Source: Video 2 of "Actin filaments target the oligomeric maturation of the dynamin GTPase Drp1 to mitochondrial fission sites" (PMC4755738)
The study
The authors use live-cell microscopy of human U2OS osteosarcoma cells, together with purified-protein assays, to ask how Drp1, a cytosolic dynamin-like GTPase needed for mitochondrial fission, is recruited to and assembles on mitochondria, and what controls this.

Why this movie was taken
It is part of the basic description of how Drp1 spots (puncta, likely Drp1 oligomers) behave on mitochondria. No drug treatment is mentioned for this movie. The cell is from a line stably expressing GFP-Drp1 (green), with endogenous Drp1 partly suppressed by shRNA; total Drp1 is about 1.6 times that of control cells. It also transiently expresses mCherry-mito7 (red), a mitochondrially targeted marker. Single panel, both colours merged, showing a small region of the cell. Spinning-disc confocal, single z-plane, one frame every 3 s; printed clock (min:sec) runs from 00:00 to 01:27. Scale bar 1 µm. The diffuse cytosolic GFP signal was probably subtracted, as described for other images in the paper.

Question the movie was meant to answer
How do Drp1 puncta behave over time on mitochondria, and what, if anything, happens to the mitochondria where they sit?

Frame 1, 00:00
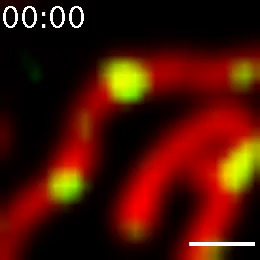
Mitochondria in this U2OS cell form tubules whose length reflects a balance between fusion and fission. Drp1 helps drive fission: this GTPase exchanges between the cytosol and the outer membrane, where receptors such as Mff help recruit it. From other work, Drp1 assembles into oligomers that can encircle a tubule and, by hydrolysing GTP, constrict it, often where ER and actin have already narrowed it. The movie asks whether assembled Drp1 persists, moves, grows or disappears, and whether the tubule beneath it divides.

At the start, Drp1 is already concentrated at discrete sites rather than coating the tubules evenly. The long, bent mitochondrion carries one large punctum at its main bend, a smaller one at a second kink, and dimmer ones elsewhere. A neighbouring, arched mitochondrion has a large, elongated punctum on one limb and a faint one at its free tip, which could be left from an earlier division, though nothing here shows that. The range of brightness probably reflects oligomers of different sizes. A very faint GFP-Drp1 spot lies away from any visible mitochondrion. The mCherry-mito7 signal shows no clear break at the large puncta, so Drp1 accumulation has not evidently produced division there; overlapping signal could hide a narrow constriction.

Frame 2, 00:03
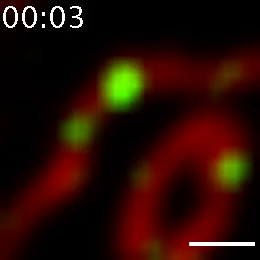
Drp1 is redistributing along the mitochondria within a single 3-s interval, but not equally at every site. Both GFP-Drp1 and mCherry-mito7 drop by roughly half across the field, probably an imaging effect, so general dimming, including that of the arched mitochondrion's limb punctum, cannot be read as Drp1 leaving. Against that background, the punctum at the second kink almost vanishes, while a clear one gains signal about 0.8 µm nearer the bend, where Drp1 was faint before. One assembly may have slid along the membrane, or the kink site may have lost Drp1 as the faint site gained it; 3-s sampling cannot separate these. The large assembly at the main bend stays in place, though its signal is clipped and cannot show whether its Drp1 content is stable.

The arched mitochondrion is nearly closing into a loop: its free limb now reaches about 0.3 µm further, and the opposite limb shifts toward it by a similar distance. A dim cleft still separates them, so there is no sign yet of fusion. No tubule has divided at a punctum.

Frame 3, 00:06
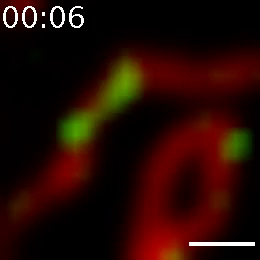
The large Drp1 assembly at the main bend has partly come apart or spread. In 3 s it loses much of its GFP-Drp1 signal and stretches along the tubule, with a faint bridge reaching toward the neighbouring punctum about 1 µm away. That neighbour stays in place but brightens. The two together carry about a fifth less GFP-Drp1 than before, so Drp1 may have moved along the membrane from one to the other, but some probably also returned to the cytosol; tilt of the first out of the focal plane could contribute.

The arched mitochondrion's free end now meets its opposite limb with no visible cleft, completing a loop by contact, overlap or fusion. Its limb punctum shifts about 0.4 µm toward the top of the arch, further than the loop itself appears to move, so it probably slid along the outer membrane. Faint puncta elsewhere come and go. mCherry-mito7 remains continuous through the bend, so losing Drp1 there did not coincide with visible division.

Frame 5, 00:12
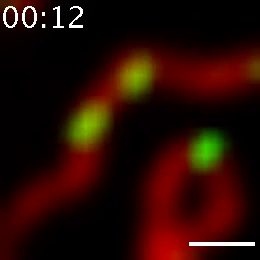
The Drp1 on the long mitochondrion has resolved back into two compact assemblies instead of merging. The faint bridge thins over 6 s until almost nothing joins them, and both puncta shift slightly with the tubule, staying about 1 µm apart. The bend assembly briefly brightens, then dims and rounds up, while its neighbour enlarges. This weakens my suggestion of steady transfer from one to the other; local subunit exchange or focal drift could explain the fluctuations.

On the looped mitochondrion, the Drp1 punctum continues to the top of the arch, moving about 0.3 µm in the first 3 s and then more slowly while brightening. It probably slides along the outer membrane while recruiting more Drp1, although the loop's own reshaping carries some of the movement. Several faint puncta fade, perhaps small oligomers disassembling. mCherry-mito7 is weak beneath and beside the bright arch punctum, which could reflect thinning or tilt out of focus; no separated ends show division.

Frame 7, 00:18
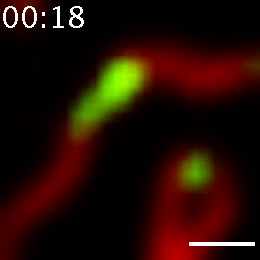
Drp1 on the long mitochondrion is now accumulating and merging. At first the two assemblies sit about 1.2 µm apart, both brightening as a faint bridge returns between them. In the next 3 s they draw to about 0.7 µm apart and join into one elongated structure, with most GFP-Drp1 at the bend end and a dimmer tail where the neighbour sat. Their separation at 00:12 was therefore only temporary. The gap closes as the tubule reshapes, but the neighbour's dimming while the bend assembly brightens suggests lateral movement of Drp1 oligomers along the outer membrane. Their combined GFP-Drp1 rises by at least half over these 6 s, more than transfer between the two could give, so recruitment from the cytosol probably contributes too; a change in focus could exaggerate the gain.

On the looped mitochondrion, the arch punctum dims and moves inward about 0.4 µm as the loop's top retracts, so it is probably being carried this time. mCherry-mito7 now shows beneath and around it, weakening my suggestion of thinning there. Neither tubule has visibly divided, even beneath the merged Drp1.

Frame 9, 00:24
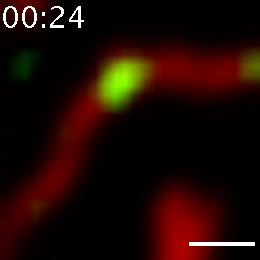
The looped mitochondrion has opened at the top of its arch, where the Drp1 punctum sat, which makes this the best candidate for division so far. Within 3 s most of the GFP-Drp1 disappears, leaving a faint remnant beside one limb's tip, and the limbs stand apart with no mCherry-mito7 joining them. By 00:24 no Drp1 remains there, and the limbs have drawn back into a blunt stub. Drp1-driven scission followed by disassembly would fit, with the severed ends recoiling. Because the Drp1 and arch faded together, though, the top may simply have tilted out of this single focal plane.

On the long mitochondrion, the merged Drp1 dims and evens out at 00:21, then consolidates into one compact, bright punctum at the bend. The tail is gone, so the two assemblies have probably coalesced, with exchange or focus altering brightness. mCherry-mito7 continues on both sides, without visible division. A faint Drp1 spot appears off the tubules, perhaps an oligomer on another membrane or an out-of-focus mitochondrion.

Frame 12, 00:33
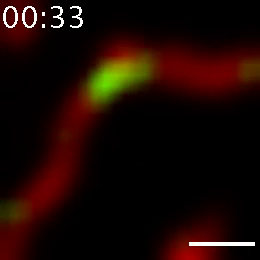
The Drp1 assembly at the main bend is not a single fixed unit: it stretches out again and partly separates. Its brightest part shifts toward the long descending limb by 00:27, leaving a dim tail. By 00:30 it has two bright lobes about 0.55 µm apart, still joined, and at 00:33 the lobe on the other side of the bend has faded. My reading of coalescence at 00:24 was therefore too firm; two oligomers may only have come too close to resolve. Another punctum on this mitochondrion brightens and dims at the same times, so a focus shift may explain part of the intensity change.

At 00:33 the Drp1 lies toward the inner side of the bend, with mCherry-mito7 along its outer side, and neither limb has separated. The other mitochondrion's stub withdraws roughly another 0.6 µm, with only a brief, faint Drp1 signal at its tip. It moves steadily, about 0.2 µm every 3 s, and the loop's top was already retracting before it opened, so this looks more like the whole mitochondrion being pulled or leaving the plane than like the snap of a cut end. Division there is possible but not shown.

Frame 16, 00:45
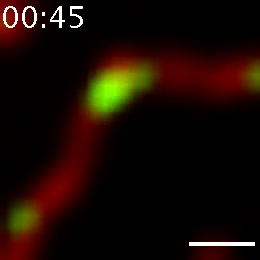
Drp1 is accumulating at the main bend while its two-part organisation persists. The larger lobe enlarges and brightens overall, despite dimming at 00:39 and stretching along the descending limb at 00:42. The smaller lobe stays dim, about 0.6-0.7 µm away, almost separates at 00:42, then is broadly bridged again. This favours two neighbouring oligomers that repeatedly approach without fully fusing. Because mCherry-mito7 does not brighten alongside, net recruitment from the cytosol or along the membrane is more likely than refocusing alone.

Lower on the descending limb, a punctum nearly vanishes by 00:39, then a clear one builds over 6 s, probably by new assembly or by growth of a small remaining oligomer. The punctum on the opposite limb also strengthens. Even so, mCherry-mito7 still runs on both sides of the bend, so a large Drp1 assembly has lasted 45 s without visible division. The other mitochondrion's stub continues withdrawing or leaving the focal plane, which does not settle whether it divided.

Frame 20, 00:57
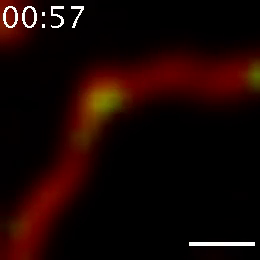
The large Drp1 assembly at the main bend is now collapsing without having visibly divided the mitochondrion. First, its two parts separate from about 0.6 to 0.8 µm by 00:51, supporting distinct oligomers. The smaller then vanishes within 3 s, either disassembling or joining the larger, which keeps only a faint shoulder on that side at 00:54. By 00:57 the larger one has abruptly lost about two-thirds of its GFP-Drp1, leaving a dim punctum and a weak trail to a faint spot about 0.6 µm down the descending limb.

mCherry-mito7 stays continuous through the bend and weakens there by only about a fifth, while the Drp1 punctum on the opposite limb keeps its brightness, so focus loss alone is unlikely. Most subunits probably returned to the cytosol, perhaps after GTP hydrolysis, while some Drp1 spread along the membrane. Lower on that limb, the newly built punctum disappears by 00:51 and only a faint spot returns by 00:57. Large Drp1 assemblies can therefore be long-lived yet apparently non-productive. The other mitochondrion's stub has left view, so its possible division remains unresolved.

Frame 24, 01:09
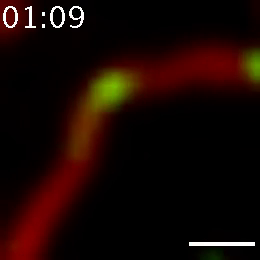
The bend site has rebuilt its Drp1 assembly, so calling the 00:57 loss a collapse was too final. At 01:00 GFP-Drp1 is still dim and split: one part stretches onto the opposite limb, while the spot on the descending limb strengthens about 0.8 µm away. Within 3 s the bend regains a large, bright punctum as that spot fades to a weak tail. Drp1 may have slid back along the membrane, but total GFP-Drp1 here rises by about 70%, more than the spot could supply, so cytosolic recruitment probably contributes. By 01:09 the punctum dims somewhat and a faint trail extends again down the descending limb.

The punctum on the opposite limb brightens one frame later, and mCherry-mito7 at the bend declines slightly while Drp1 builds, which argues against refocusing alone. Something at the bend, perhaps receptors, ER contact or membrane shape, probably favours reassembly. From other work, Drp1 oligomers diffuse along mitochondria and stall at already constricted sites (PMC13364638). At 01:09 mCherry-mito7 is weaker just beyond the punctum on the opposite limb but remains continuous on both sides, so neither division nor a clear constriction is visible.

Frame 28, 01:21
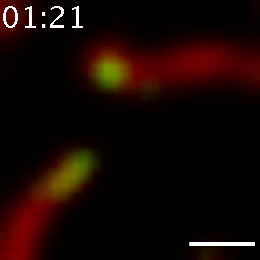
The long mitochondrion has now probably divided within its Drp1-coated stretch at the main bend. Between 01:09 and 01:12, a gap of roughly 0.4 µm in mCherry-mito7 opens between the punctum and its trail down the descending limb, where no distinct thinning showed 3 s earlier. It widens to about 0.9 µm by 01:21, while both blunt ends remain visible, so simple tilt out of focus is unlikely. The matrix marker cannot show directly that the outer membrane was cut, but sustained separation strongly suggests it.

GFP-Drp1 on the two ends together falls by about 30% as the gap opens, so some Drp1 probably left at scission. Drp1 still marks both new ends: the trail stays on the descending one and most stays on the other. Scission may have split one scaffold or cut at its edge; with purified Drp1, edge cuts were commoner (PMC6286342). The bend-side punctum dims, then becomes compact and bright again by 01:21. GFP-Drp1 on the descending end rises nearly fourfold and extends about 0.8 µm behind the tip. The bend-side end keeps nearly the same total, so this is probably new recruitment. Calling this assembly non-productive at 00:57 was premature: the same site later divided. The opposite limb's distal punctum, in contrast, fades or slides out of view without a visible break.

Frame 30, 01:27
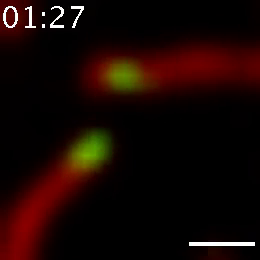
The two daughter mitochondria remain separate, each keeping Drp1 for at least 15 s after the probable division. The descending daughter's tip advances about 0.3 µm toward the bend-side end, narrowing the gap from about 0.9 to 0.5 µm, yet no mCherry-mito7 bridges it. Two in-focus ends moving independently strengthen the case for scission. The advance probably reflects cytoskeletal pulling or tubule relaxation, and does not show refusion.

On the descending daughter, the stretched Drp1 shortens by roughly a quarter and brightens at the tip. Its total GFP-Drp1 rises only slightly now, so oligomers are probably gathering along the membrane more than arriving from the cytosol. On the bend-side daughter, the faint neighbouring spot becomes a tail of the main punctum. Between 01:24 and 01:27 that punctum moves about 0.15 µm inward and dims while the end itself reaches outward, leaving mCherry-mito7 beyond it at the tip. Drp1 has therefore probably slid along the outer membrane, so assembled Drp1 can outlast scission and remain mobile instead of disassembling at once. The GFP tag may lengthen this persistence, since in other work it slowed disassembly (PMC7479153).

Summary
Drp1 cycles between the cytosol and mitochondrial outer membrane, where, from other work, its oligomers constrict tubules by hydrolysing GTP. In this U2OS cell, Drp1 began in discrete puncta of unequal brightness (00:00). On the long mitochondrion, neighbouring assemblies repeatedly approached, seemed to merge and separated again (00:06–00:51), suggesting oligomers that move along the membrane without always fusing. During the merger at 00:12–00:18 their combined GFP-Drp1 rose by at least half, so recruitment probably added to movement. The bend assembly lost about two-thirds of its GFP-Drp1 by 00:57, then rebuilt by 01:03. Between 01:09 and 01:12 the matrix marker parted within this Drp1-coated stretch, between the punctum and its trail. The two ends stayed separate through 01:27, both carrying Drp1, so the mitochondrion had probably divided. On the looped mitochondrion, a punctum travelled to the top of the arch by 00:12, and the arch opened there at 00:21–00:24. That may have been an earlier division, but the tubule could have left the focal plane. Other puncta faded without visible division.

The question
The movie answers this partly. Drp1 puncta are dynamic: they move along mitochondria, brighten, dim, approach and separate (00:03–00:18, 00:27–00:51). Their presence does not ensure prompt division, since mCherry-mito7 stayed continuous through the bend for about 70 s despite large assemblies. Division then probably occurred within one, with the gap first visible at 01:12 and still open at 01:27; the loop at 00:21–00:24 is a weaker case. Assembled Drp1 persisted on both ends. One small region, one focal plane and 3-s sampling cannot give the frequency of productive puncta, separate true fusion from close approach, or prove outer-membrane scission. The brightest puncta are clipped, so their gains and losses are underestimated. Modestly raised Drp1 may also affect behaviour, and the GFP tag may lengthen punctum lifetimes, since tagging slowed oligomer disassembly elsewhere (PMC7479153).

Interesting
First, the bend regained Drp1 after 00:57 and later divided there. It may be a preferred site, marked by receptors, ER, actin or curvature. On wide membrane tubes, purified Drp1 also produces cycles of constriction and relaxation without scission (PMC6286342), so the earlier loss could be a failed attempt. Confidence is moderate for reassembly, low for cause. Imaging Mff, ER and actin together, with receptor depletion, would test this.

Second, Drp1 on the descending daughter's end rose nearly fourfold after separation (01:12–01:21), while the other end kept about the same total; it then mainly compacted. It may bind the curved new end, or remain there before recycling. In another movie of this study, a free mitochondrial tip kept a Drp1 punctum for about 50 s, so tips can hold Drp1 well away from any division seen. Confidence is high that signal increased, moderate that Drp1 was recruited. Photobleaching that tip would distinguish cytosolic supply from supply along the daughter; a GTPase-defective mutant would test whether hydrolysis drives removal.

Third, the bend punctum often had two lobes (00:30–00:51), and just before the break it had a trail; Drp1 then marked both ends. Scission might occur between neighbouring oligomers, at the edge of one, or by splitting one. With purified Drp1, 26 of 35 cuts left the scaffold intact, at its edge, and 9 split it (PMC6286342). Confidence is low, because 3 s and diffraction hide the cut. Faster super-resolution imaging with an outer-membrane marker, and photoconversion of one lobe, would test this.

